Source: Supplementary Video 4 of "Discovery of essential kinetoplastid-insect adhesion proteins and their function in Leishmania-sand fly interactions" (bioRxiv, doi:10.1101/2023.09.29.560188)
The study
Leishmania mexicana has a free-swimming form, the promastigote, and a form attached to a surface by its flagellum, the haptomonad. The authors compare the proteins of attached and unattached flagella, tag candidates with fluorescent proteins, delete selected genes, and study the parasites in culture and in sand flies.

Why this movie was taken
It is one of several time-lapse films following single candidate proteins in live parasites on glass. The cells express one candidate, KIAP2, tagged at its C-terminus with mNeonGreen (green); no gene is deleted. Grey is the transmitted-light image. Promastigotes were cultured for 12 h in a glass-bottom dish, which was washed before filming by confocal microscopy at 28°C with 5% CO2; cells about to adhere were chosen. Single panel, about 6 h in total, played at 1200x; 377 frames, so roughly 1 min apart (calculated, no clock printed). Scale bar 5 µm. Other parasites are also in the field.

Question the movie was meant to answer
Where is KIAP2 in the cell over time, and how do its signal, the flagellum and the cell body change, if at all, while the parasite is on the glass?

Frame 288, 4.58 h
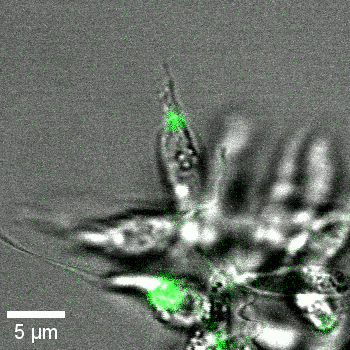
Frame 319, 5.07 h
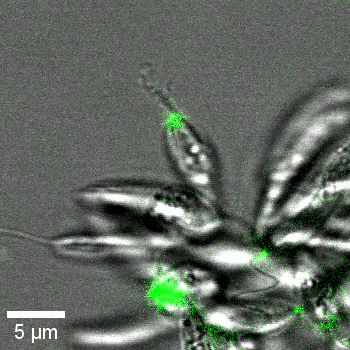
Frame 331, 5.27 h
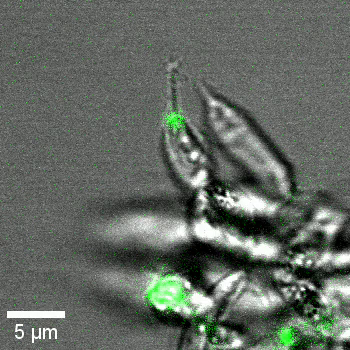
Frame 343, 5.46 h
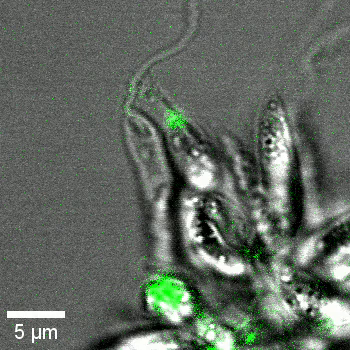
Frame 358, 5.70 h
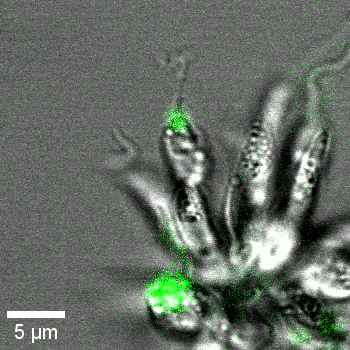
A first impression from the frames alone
Emptied flagellar sleeve: a thin thread and knotted tuft outlast the firm shaft. Seen: by about 5.7 h the firm shaft is only about a micrometre long, yet a much thinner thread ends in a granular, branched tuft about 3.5-5 µm from the deposit in almost every posture to the end. Inference: axoneme and paraflagellar rod are removed faster than membrane, leaving a collapsed sleeve that rounds up or vesiculates at its end. If so, shortening here is core removal with delayed membrane loss, not a coordinated retraction. Alternatives are a defocused or moving thin shaft, or extracellular material stuck to the tip.

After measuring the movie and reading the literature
Granular tuft appears beside the shrinking flagellum
As one Leishmania cell settles on glass and shortens its flagellum, grainy branched material appears beside the flagellum hours before the flagellum is nearly gone, so that material did not start as the empty skin left after the flagellum's core was removed.

What cannot be tested here comes first: the film has no membrane, axoneme, rod or matrix label, it follows one cell, and early and late granules are linked by repeated sightings, not by tracking.

The cell sticks down where its flagellum leaves the body and then loses its long flagellum over hours. At the end, the first reader saw a thin thread and knotted tuft beyond a stub, and inferred an empty membrane sleeve. The structure is real. In ten clear late frames the tuft lies 4.3-5.6 µm from the KIAP2 deposit, and the thread has about a third of the stub's contrast, above background in 8 of 10 frames. It recurs across many postures.

The explanation for the tuft does not fit the earlier film. Two or more granules near the deposit appear in 3 of 72 clear frames at the start (control 1), 12 of 35 in frames 111-145 (control 1), 68 of 135 in 146-285 (control 7) and 34 of 38 at the end (control 6). They are about five times denser beside the shaft near the deposit than beside its distal part, so optical fringes are not the main cause. At frames 202, 204 and 219 they sit 3-4 µm from the deposit while the traced shaft is 5.7-6.9 µm long, and in frames 286, 292, 294 and 306 shaft and granules form separate branches.

Some counts go the other way. In 33 of 80 such frames in 111-285, and in 19 of 23 in frames 286-320, a granule lies within 2 µm of the traced tip, although the trace can run into the tuft. Granules also increase as the shaft shortens at about 2.6 µm per hour. Shed flagellar membrane therefore stays possible.

The thread is a different matter. Two of three mature haptomonads in source Fig. 1b have a thin thread beyond the flagellum, without a tuft, and Video 1 ends with a thin strand. A residual, core-poor flagellar end is plausible, untested, and not new in principle: the group's EM shows axonemes shorter than the attached flagellum.

The branched tuft is absent from the one comparable film. The paper prints it unmarked in Extended Data Fig. 3b. The nearest paper, PMC10195081, reports filamentous matrix around attached cells in culture, and the source links similar material to vesicles at the plaque.

Verdict: a real structure; the tuft most likely is matrix, debris or shed membrane that was there before the shaft was short. Interest is low without a label or a second cell.

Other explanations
(a) Emptied sleeve whose end rounds into the tuft (first reader). For: thread is in line with the stub late on; paler distal end in frames 288-294; a thin thread beyond the flagellum in 2 of 3 mature cells of Fig. 1b and a thin strand in Video 1; EM in PMC10195081 reports axonemes of 3.3 µm in tip-attached cells regardless of flagellum length. Against: granules hours earlier beside a long shaft. As origin of the tuft about 12%; for the thread alone about 50%, untested.
(b) Membrane tubules or vesicles shed from the flagellum during shortening. For: beaded look, growth with shortening, vesicles near the plaque in tomograms. Against: no membrane label. About 33%.
(c) Secreted filamentous matrix or debris from cells and medium. For: gel-like matrix around in vitro attached cells (PMC10195081), crowded field. Against: no label. About 55%.
(d) Defocus, scan shear or shaft fringes. Against: many postures, 8 of 10 thread frames above background, halo control. Under 3%.

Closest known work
Nearest: PMC10195081 (passages opened): adhesion on glass in five stages, flagellum shortening with membrane expansion, axoneme shorter than the attached flagellum, no paraflagellar rod, and a filamentous gel-like extracellular matrix in vitro. Same: shortening, core shorter than membrane, extracellular filaments. Left as new: the timing of a growing branched tuft beside the shaft of one live cell; not described in passages read.
PMC11322530 (passages opened): published source; vesicles and matrix, no tuft in passages read.
PMC13416946 (passages opened): KIAP4, same process, no tuft in passages read.
PMC6879719 (passages opened): flagellum disassembly in Leptomonas; different process.
PMC10500826 (not opened): secreted filamentous proteophosphoglycan.

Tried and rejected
Shaft tracing failed before about 1.1 h (faint flagellum) and ran into the tuft after about 4.3 h. A first script failed. An area-based granule index mixed in shaft edges; replaced by counted spots with empty-field and distal-shaft controls. The control also rises late as other cells enter. Spots were counted only above the deposit, so earlier material elsewhere could be missed. Onset at frames 76-110 is not established with >=2 spots (3/35 vs 1/35); >=1 spot gives 12/35 vs 2/35. Neighbouring cells too crowded to test. Not run because no label exists: membrane, axoneme, rod or matrix identity.

